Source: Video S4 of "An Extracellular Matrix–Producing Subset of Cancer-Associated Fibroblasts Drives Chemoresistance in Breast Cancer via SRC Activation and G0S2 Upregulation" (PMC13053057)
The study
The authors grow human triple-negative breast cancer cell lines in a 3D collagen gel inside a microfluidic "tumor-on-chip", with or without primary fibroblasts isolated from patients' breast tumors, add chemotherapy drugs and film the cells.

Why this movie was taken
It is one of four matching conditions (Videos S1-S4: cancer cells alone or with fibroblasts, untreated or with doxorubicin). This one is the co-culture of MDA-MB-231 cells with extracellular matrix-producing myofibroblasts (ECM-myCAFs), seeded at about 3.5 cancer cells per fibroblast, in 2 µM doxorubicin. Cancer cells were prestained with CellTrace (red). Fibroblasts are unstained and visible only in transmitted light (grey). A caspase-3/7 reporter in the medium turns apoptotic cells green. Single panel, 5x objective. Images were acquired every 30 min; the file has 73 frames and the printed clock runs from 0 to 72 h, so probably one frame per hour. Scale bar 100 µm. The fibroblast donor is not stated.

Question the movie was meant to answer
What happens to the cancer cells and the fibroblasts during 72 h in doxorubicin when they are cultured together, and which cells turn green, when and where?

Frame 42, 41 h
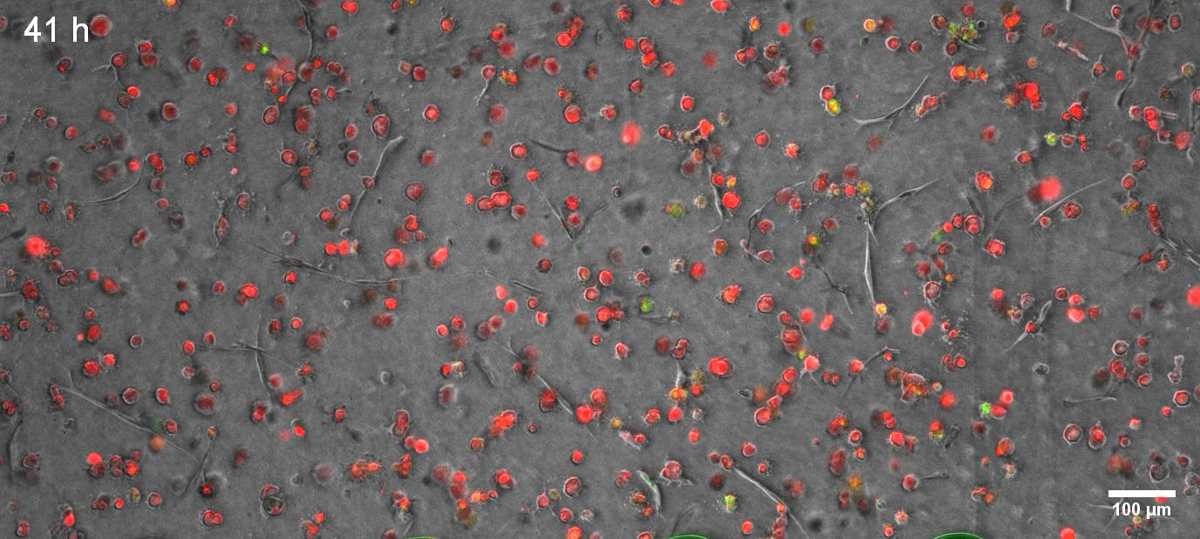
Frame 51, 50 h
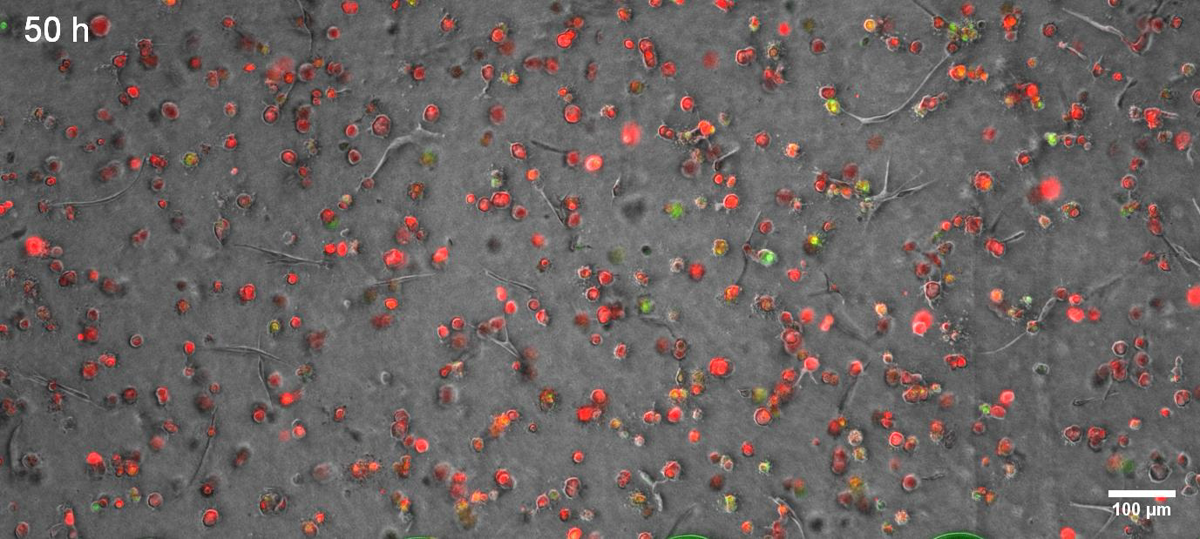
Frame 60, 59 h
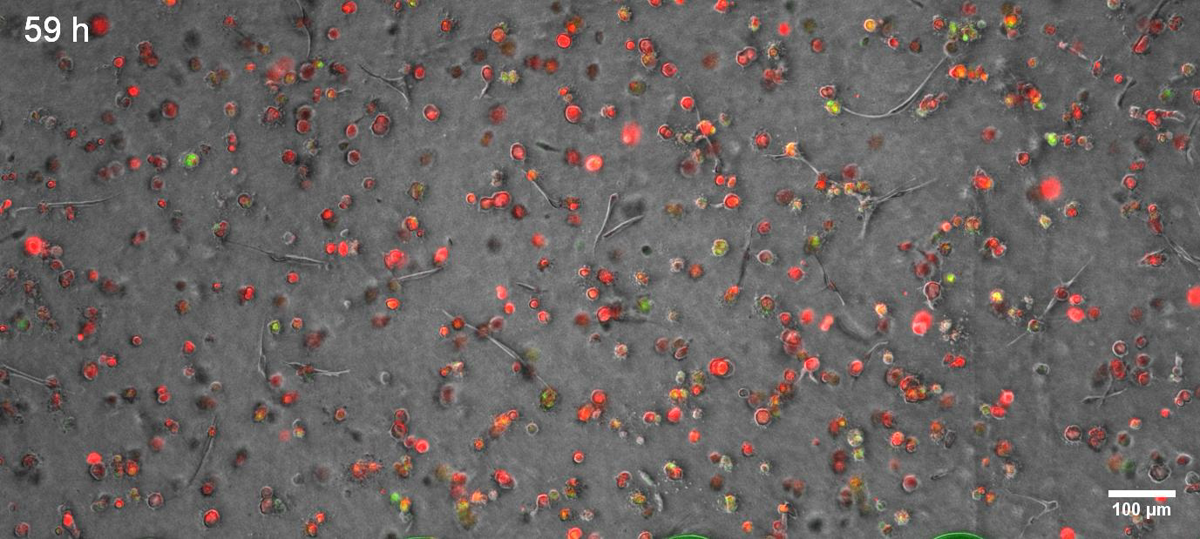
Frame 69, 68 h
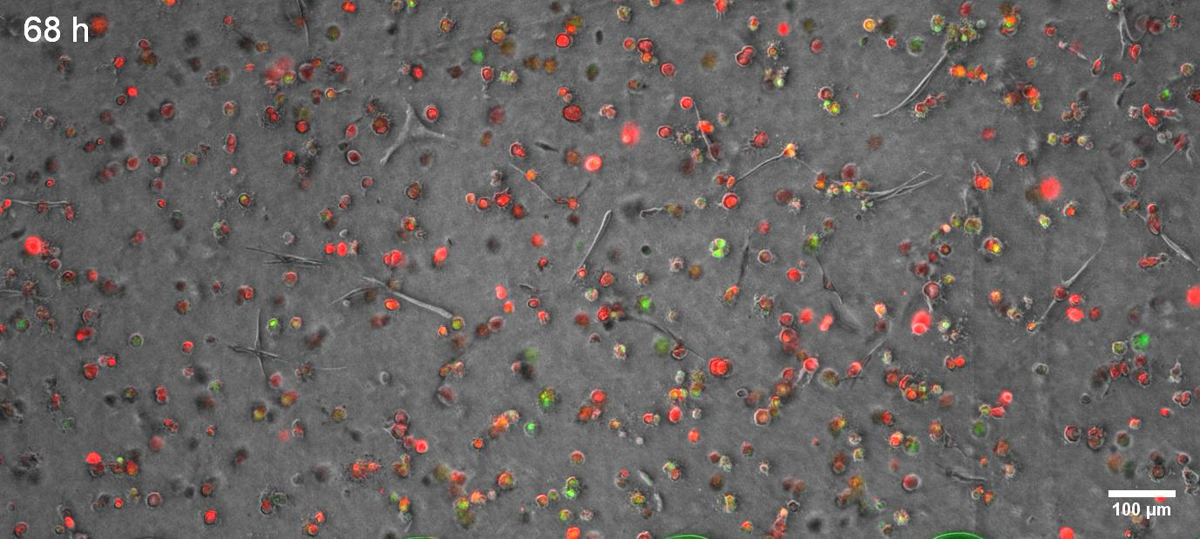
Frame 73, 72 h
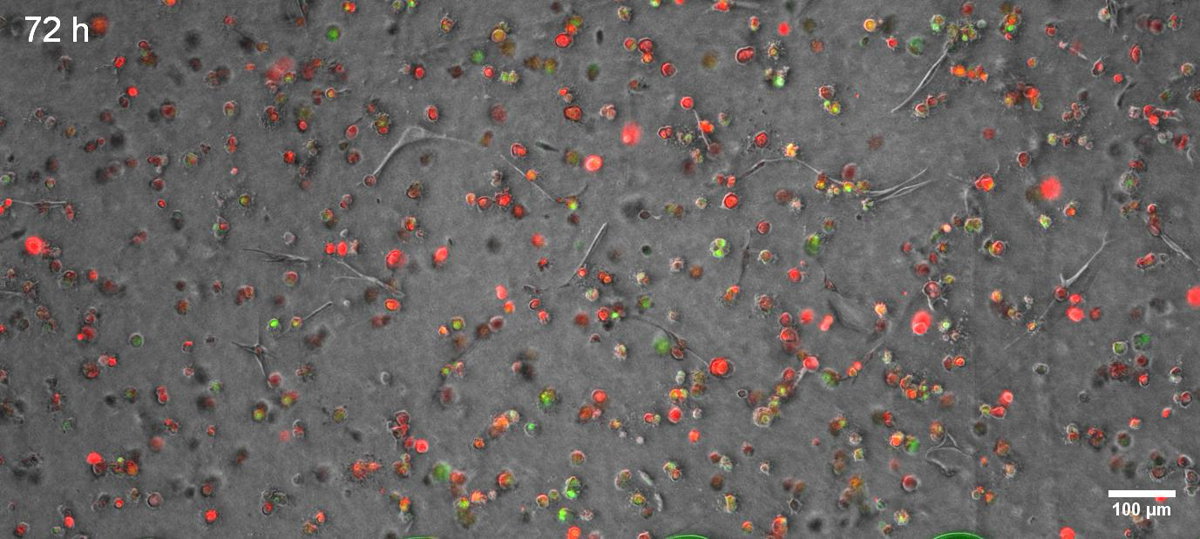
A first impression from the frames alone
A swollen caspase-positive body is replaced by a round, CellTrace-labelled, largely reporter-negative cell in the same place. Before 49 h a CellTrace-labelled round cell lies here. It turns strongly caspase-positive and swells at 49-53 h. At 55 h a pale elongated shape spans the corpse and a CellTrace-tinted body that had lain against the fibroblast. From 57 h a compact, rimmed, CellTrace-containing cell occupies the corpse's position, the reporter is mostly gone, and the tinted body beside the fibroblast is no longer distinct. The notes explained the fading as leakage, but leakage alone should leave a pale ghost rather than a labelled, rimmed cell. Possible readings: the tinted neighbour moved onto or engulfed the corpse; the cell survived its caspase activation (anastasis, known in other systems); or a second cell lay behind it all along and was uncovered. The simple overlap explanation is still likely.

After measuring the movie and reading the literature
Dying cancer cell's place taken by labelled neighbour
In one event in a doxorubicin-treated gel, a cancer cell switched on its death reporter and collapsed while a dye-labelled body attached to it left a fibroblast and ended up on the same spot, so what looks like a dead cell recovering is more probably a neighbour taking its place.

What cannot be tested comes first: this is one event, and the film has no nuclear label, membrane marker or depth, so neither a second cell nor uptake of a corpse can be proved.

The first reader's sequence is there. A CellTrace-labelled cell turns on its caspase reporter at frame 50, swells, and by frame 58 a compact, rimmed, red, mostly reporter-negative cell occupies the spot.

Did the cell recover, or did another take its place? The second is more likely. While the reporter is bright, red at the site falls from about 8,600 to 3,700 units. A second red body beside the fibroblast keeps its dye and pushes out a bulb. Between frames 55 and 58 that body falls to background while the site returns to about 6,000, and a kymograph shows the tracks merging. A cell hidden there all along would not give this dip and return, and recovery would leave the second body's loss unexplained.

Several measurements weaken this. Only about half of the red lost beside the fibroblast reappears at the site, and red of the whole complex dips at frame 56 and then rises. From about frame 28 a pale stalk joins the two bodies, so they may be lobes of one stretched cell, and the second body's origin is unresolved because total red fell at frames 25-30. I give replacement about 60% and the one-cell, two-lobe reading about 25%.

The occupant sends tethers to the fibroblast for about ten hours and carries a faint green patch; its shape changes exceed its neighbours' only modestly above noise. From frame 70 it blebs and green rises, so survival was probably brief.

Reporter fading is ordinary: 102 of 126 followed events lose half. Return of red is rare: 1 clear case of 46 fading events in S4, with a rebound of 3.4. None comparable was recognised among 202 fading events in four other movies (119, 23, 44 and 16), although two weak S2 candidates were not viewed. One case says nothing about whether fibroblasts or drug cause it.

The parts of the source paper I read, including Fig. 2 and Fig. 4, report population curves and fibroblast proximity. The nearest opened paper films doxorubicin-treated MCF-7 cells engulfing neighbours; what is left as new is this one instance. It is a caution that a caspase-positive spot turning red again need not be a recovered cell (inference).

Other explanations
1. Two lobes of one cell: the caspase-positive part lyses or pinches off and the far lobe retracts and rounds up. About 25%. For: continuous pale outline at frames 31-48; the body's red fell as the stalk body appeared. Against: opposite dye behaviour of the lobes at frames 49-55.

2. Anastasis, recovery of the caspase-positive cell itself. About 7%. For: a live-looking, reporter-low cell in the same place; known phenomenon. Red rising from frame 56 in the whole complex also sits with it. Against: the green body swells and loses red and collapses as the second body arrives, whose loss would be unexplained; later blebbing with rising green gives no lasting recovery.

3. A second cell hidden at the spot all along. About 5%. Against: site red halves and returns in step with loss beside the fibroblast. Masking of red by green is an unlikely cause: of the 45 other fading events in S4, only 1 has a rebound of 1.3 or more.

4. Leakage alone or display artefact. About 3%. Reporter fading is ordinary: 102 of 126 events fall below half; this collapse ranks 20th of 72 for speed. Against: leakage does not restore red.

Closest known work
Nearest opened: PMC9632905 (passages): doxorubicin-treated senescent MCF-7 cells contact, overtop and engulf neighbouring tumour cells, filmed live. Same: breast cancer line, doxorubicin, live contact and overtopping. Differs: untreated prey, no caspase reporter, confocal proof of engulfment; here engulfment is not shown.

PMC3409234 (opened, passages): LIP-expressing MDA-MB-468 cells wrap CellTracker-labelled live neighbours in time-lapse. Differs: forced expression, live prey.

PMC10290709 (not opened, abstract opening): breast cancer cells survive chemotherapy-induced caspase activation; precedent for the recovery rival.

PMC10544585 (not opened): review of cell-in-cell structures and therapy resistance.

Left as new: only one filmed instance in which a caspase-positive spot beside a fibroblast becomes red and reporter-low, apparently by replacement. No paper with this sequence was found in a small number of searches.

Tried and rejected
Reporter fading as the unusual feature: rejected, 102 of 126 events fade. Fast collapse as a sign of engulfment: rejected, rank 20 of 72. Red conservation to prove the stalk body's origin: failed, total red fell at frames 25-30. Red conservation to prove transfer at frames 55-58: only partly met, about 2,300 gained against 4,600 lost. Second rebound case in S4 at (865, 210): debris cluster on a moving fibroblast. S2 ratios 1.48 and 1.33 were not viewed: the first is a red rise from 46 to 74 after a loss from 2,366, the second 726 to 965. S17 not usable.

